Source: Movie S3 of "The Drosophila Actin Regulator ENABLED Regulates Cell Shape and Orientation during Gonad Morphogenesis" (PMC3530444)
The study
The embryonic gonad is built from two cell types, primordial germ cells (PGCs) and somatic gonadal precursors (SGPs). The authors film SGPs in living Drosophila embryos and test what the actin regulator Enabled (Ena) does in shaping the gonad.

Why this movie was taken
It is the ena mutant counterpart of wild-type movies of the same process. It shows a gonad in an ena mutant embryo from middle stage 13 to stage 14 (allele not named in the caption). Single greyscale panel: the signal is EGFP fused to the F-actin-binding domain of Moesin, driven by D-six4 sequences, which outlines SGPs and their protrusions. The reporter starts broadly in the mesoderm and becomes gradually restricted to SGPs, so other tissue may also be bright. PGCs have no marker of their own here. Two-photon time-lapse, 40x objective, one frame every 3 min; 27 frames in the file. No clock or scale bar is printed, and the embryo's orientation is not stated for the movie.

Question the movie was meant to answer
How do the SGPs behave (position, shape, protrusions) in an ena mutant, and what happens to the overall shape of the gonad over this period?

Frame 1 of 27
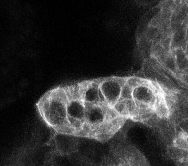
The embryonic gonad is being assembled from two partners: mesodermal somatic gonadal precursors (SGPs), outlined by the Moesin F-actin reporter, and unlabelled primordial germ cells (PGCs). From other work, SGPs from several parasegments join into an elongated band around arriving PGCs, extend thin processes between them, and then draw the group into a compact, rounded gonad. SGP adhesion and cortical actin drive this. Ena promotes actin filament elongation at protrusion tips and junctions, so its loss tests whether SGPs still take up the right shapes and positions to round the gonad.

Here the SGPs have already joined into one continuous tissue, still clearly longer than wide, with one tapered end and an indentation along one flank. Actin-rich SGP borders curve closely around some large dark bodies, which are probably PGCs, so some wrapping is possible without normal Ena. Smaller, soft-edged dark areas could instead be SGP nuclei, which exclude much of the reporter. F-actin is concentrated along the outer surface and in dense strands at the broader end, where SGPs may be clustered. Only a few fine processes leave the surface. Whether this tissue can compact cannot be judged from one time point; the fainter neighbouring tissue probably retains early mesodermal reporter.

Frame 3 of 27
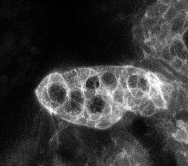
The SGPs keep remodelling the actin-rich borders around the enclosed bodies, but over these 6 minutes the mutant gonad does not compact. It remains about as long and as wide as before, with the same tapered end, flank indentation and dense F-actin at the broader end.

Inside, the large body at the tapered end now sits within a nearly complete actin-rich ring. Fine actin-rich lines also cross its neighbour and the body at the broader end, each of which looked undivided before. These may be SGP processes or sheets passing between or over PGCs, which would mean that ensheathment is still active without normal Ena. However, the neighbouring tissue also changes appearance, so part of this is probably a shift in the optical section.

A thin process persists below the tapered end, with F-actin concentrated at its base by the end of the interval. SGPs therefore seem able to maintain some protrusions, although whether this one pulls on or anchors the gonad is unknown.

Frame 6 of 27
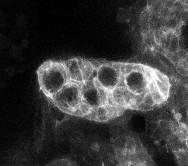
SGPs are still rearranging around the enclosed cells, but over these 9 minutes the rearrangement does not shorten the mutant gonad. Its length and width barely change, although the tapered end becomes blunter and the flank indentation less than half as deep as at the start, so local contours smooth without overall compaction.

The broader end changes most. At first pale, soft-edged tissue lies beyond its F-actin strands; by the end a crisp actin-rich outer border encloses elongated, probably somatic, cells, with strands fanning between them, and the signal there brightens. Somatic cells may be consolidating or joining here, although a shift in section could also bring them into view.

Inside, the body at the broader end, previously crossed by a line, is a single round profile with an actin-rich rim, so that line was more likely a passing optical section than a lasting SGP partition. A second probable PGC in the middle becomes larger and fully rimmed. Beside it, a dark profile that was round at the start shrinks to a small angular remnant, probably a PGC leaving the section. The process below the tapered end persists but looks shorter, while fine spikes appear near that end, so protrusive activity is not abolished.

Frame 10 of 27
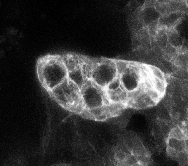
The mutant SGPs keep reshaping their contacts around the enclosed cells, but over these 12 minutes this still does not round up the gonad. It remains about twice as long as wide, shortening by at most a few percent, and a shallow flank indentation persists.

A thin, continuous actin-rich partition stays between the probable PGC at the tapered end and its neighbour, supporting SGP sheets passing between germ cells. At the broader end, the F-actin strands merge into a denser mass that brightens while the rest of the gonad does not. This points to a local rise in reporter or F-actin among the cells clustered there, rather than a brighter image overall. The adjacent probable PGC goes from round to oval, narrowing along the gonad's length. Crowding SGPs may be squeezing it, although a shift in section could also narrow its profile.

Small dark spaces come and go between cells, as expected if PGC edges move in and out of the section. Short spikes on the upper flank appear and shrink within minutes, and the process below the tapered end persists. Protrusions therefore still form without normal Ena, but without visible net shortening.

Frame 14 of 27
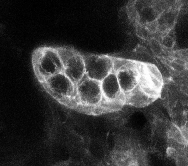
The SGPs hold most of the enclosed cells in separate actin-rich compartments, yet the mutant gonad still does not compact: over these 12 minutes its length is essentially unchanged, a shallow flank indentation persists, and the F-actin signal at the broader end brightens further while the rest of the gonad dims slightly.

Seven large, rimmed profiles, probably PGCs, now lie packed together, with thin shared borders meeting at junctions between them. Three of them grew steadily from small or mottled areas. Growth of the PGCs themselves is unlikely at this speed; the optical section is probably now passing nearer their middles. Individual ensheathment by SGPs therefore seems largely possible without normal Ena, although one section cannot show that each wrapping is complete.

One of these profiles opened from a small dark space beside the broader-end cell, so that space was probably the edge of a PGC. The broader-end cell itself is round again, so sustained squeezing is not supported.

Fine actin-rich strands now cross the cell at the tapered end, perhaps SGP processes or its wrapping cut obliquely. The process below that end thins to a faint line and is then lost from view, through retraction or loss of focus.

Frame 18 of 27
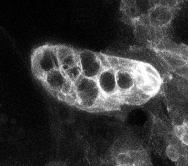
The SGPs keep reworking the actin-rich partitions between the enclosed cells, but over these 12 minutes the mutant gonad still does not compact: its length and width change by only a few percent. The flank indentation sharpens into a small step, and the broader end brightens further into an actin-rich cap around paler, elongated cell bodies.

A short, pointed process juts from the tip of this cap toward the neighbouring tissue and shortens within about 3 minutes, so outer protrusions still form without normal Ena.

Inside the second probable PGC from the tapered end on the upper flank, actin-rich strands progressively appear until only small dark pockets remain. SGP processes may be spreading over it, or the section may now graze its wrapping; the changing neighbouring tissue favours some focal shift.

In the next upper cell, a short, hooked actin-rich process curls inward, then lies along the cell's edge as its profile narrows. This looks like an SGP extension folding around a PGC, yet the actin-rich border on that cell's outer side starts to fade. Between cells nearer the tapered end, the border resolves into two parallel lines, probably two faces of a thin SGP sheet or two apposed cortices. Local wrapping therefore seems to continue, uncoupled from overall rounding.

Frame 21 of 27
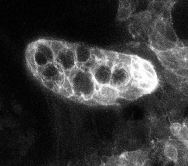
The SGPs' actin-rich borders inside the mutant gonad shift within minutes, but over these 9 minutes the organ does not shorten. It is still more than twice as long as wide, its flank indentation is reduced to a small notch, and the broader end carries a compact actin-rich cap.

The clearest change is in the large oval cell on the upper flank. Its outer actin-rich border keeps fading, while the flank on either side stays bright. A thin, straight actin-rich line then crosses it, and afterwards only a smaller rounded profile remains at the surface, rimmed on its inner side but not clearly on its outer side, with fine F-actin mesh beneath. An SGP sheet may have pushed between two bodies, leaving the outer one partly uncovered, or the section may have moved onto overlapping neighbours or a surface cleft. A similar line in the large cell below is gone 3 minutes later, leaving an actin-rich fold at its edge, so it was not a lasting partition.

The second cell from the tapered end is largely dark again; its earlier strands were therefore probably wrapping cut at a grazing angle rather than progressive coverage. Most other cells remain individually enclosed, still without visible compaction.

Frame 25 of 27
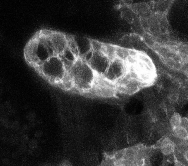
The SGPs keep most enclosed cells in separate actin-rich compartments, but over these 12 minutes the mutant gonad still does not compact. It remains more than twice as long as wide, with the bright actin-rich cap at the broader end. The flank indentation is now only a small notch, edged by a short actin-rich lip.

Beside the cap, two probable PGCs first share a thin border, which resolves into two parallel lines by the end. This again fits a thin SGP sheet, or two apposed cortices, between them; the inner cell also lengthens toward the upper flank. Near the tapered end, the lower cell becomes large and round while its two upper neighbours shrink to small dark pockets. Such opposite changes probably reflect a tilted or shifted section more than real growth.

The dark body on the upper flank still lacks a clear actin-rich outer border in every frame of this interval and looks continuous with the exterior, although bright borders line its sides. Its persistence over 12 minutes makes a momentary focus change unlikely, but whether it is a PGC left uncovered by SGPs or a surface cleft cannot be told without a germ-cell marker.

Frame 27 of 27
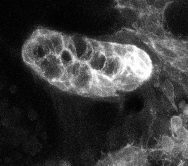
The mutant SGPs are still shifting their contacts around the enclosed cells, but the gonad ends the movie without rounding up. Over these last 6 minutes it stays more than twice as long as wide, with the bright cap at the broader end and only a small notch left on the flank.

Beside the cap, the paired lines between two probable PGCs give way to one thin border bowed toward the broader end. The cells may be pressed closer, or the section may cut the border more squarely, so the double line is weaker evidence for an SGP sheet than I suggested. Fine curved strands, probably layered SGP processes, flank the dark body on the upper flank, but its outer covering remains unclear.

Across about 78 minutes SGPs kept making protrusions and partitions and smoothed the outline, yet the gonad's length changed by only about 2%. That alone does not prove a compaction defect. Compaction normally finishes by stage 15 (PMC5127561), after this movie ends, and a wild-type gonad filmed over the same stages for about 58 minutes also shortened little, although it widened slightly. A role for Ena in whole-organ rounding is compatible with this embryo, but more embryos and later stages are needed.

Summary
Somatic gonadal precursors (SGPs) build the gonad by adhering, extending actin-rich processes between germ cells and, in wild type, drawing the group into a compact organ by stage 15 (PMC5127561). At the start of this ena mutant movie the SGPs already form one continuous tissue, a little over twice as long as wide, around dark bodies that are probably PGCs. By 15 min the tapered end is blunter, the flank indentation is less than half as deep, and a crisp border encloses elongated cells at the broader end. That end then brightens steadily, clearly by 27 min and as a compact cap by 60 min, while the rest of the gonad stays level or dims slightly. By 39 min seven rimmed profiles lie packed with thin, mostly shared borders. From 39 to 78 min, partitions appear, double and vanish within minutes, partly because the optical section shifts, and one cell on the upper flank loses its clear outer border between about 48 and 60 min. The indentation ends as a small notch. Length changes by only about 2% over 78 min: surface smoothing and internal remodelling continue without clear whole-organ compaction.

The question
Partly answered. Gonad shape is the clearest result: the organ stays elongated in frames 1, 6, 14, 21 and 27, despite smoother contours. SGPs remain joined, border most probable PGCs with actin-rich partitions (best in frame 14), and make occasional short outer processes (frames 1–13 near the tapered end, frames 7–8 on the upper flank, frame 17 at the cap), so normal Ena is not strictly required for these in this embryo. The wild-type movies only partly sharpen the contrast. At early stage 13 a wild-type gonad shortens visibly, by roughly a tenth in 28 min. From middle stage 13 to stage 14 another shortens only about 3% in 58 min, going from about 2.1 to 1.8 times as long as wide, while the mutant stays near 2.3. The difference is in the expected direction but small, from single sections of single embryos with hand-drawn outlines. Individual SGP shapes and paths are poorly resolved because neighbouring cells share the reporter, and one section cannot show complete wrapping. Whether protrusions are fewer, shorter or misplaced, and whether the mutant would round up later, needs more embryos followed to stage 15.

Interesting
1. A bright, actin-rich cell cluster forms a cap at one end (border and strands by frame 6, brighter by frame 10, compact cap by frames 21–27). The wild-type gonad at this stage shows no comparable cap. In males, male-specific SGPs migrate as a tight cluster to the posterior gonad and express a Six4 enhancer reporter strongly; a few bright cells join in females too (PMC1885258). These could be such cells, although rising reporter in ordinary SGPs could also explain it, and embryo sex and orientation are unknown. Low to moderate confidence. Test: sex the embryos, and stain for Sox100B and an anterior–posterior marker.

2. A dark body on the upper flank lacks a clear outer actin border (fading from frame 17, unclear in frames 21–27) while the flank beside it stays bright. A PGC may be losing SGP cover, or this may be a cleft. Low confidence. Test: label PGCs with Vasa or a live germline marker, and take full z-stacks.

3. Packed profiles meet at foam-like junctions (frame 14), yet the organ stays long. Local adhesion may be separable from the tension that rounds the whole gonad. Wild-type cells also pack this way late in their movie, so the packing itself is not peculiar to the mutant. Moderate confidence in the packing, low in the mechanism. Test: laser-cut outer and inner borders in both genotypes, image myosin and E-cadherin, and restore Ena only in SGPs.

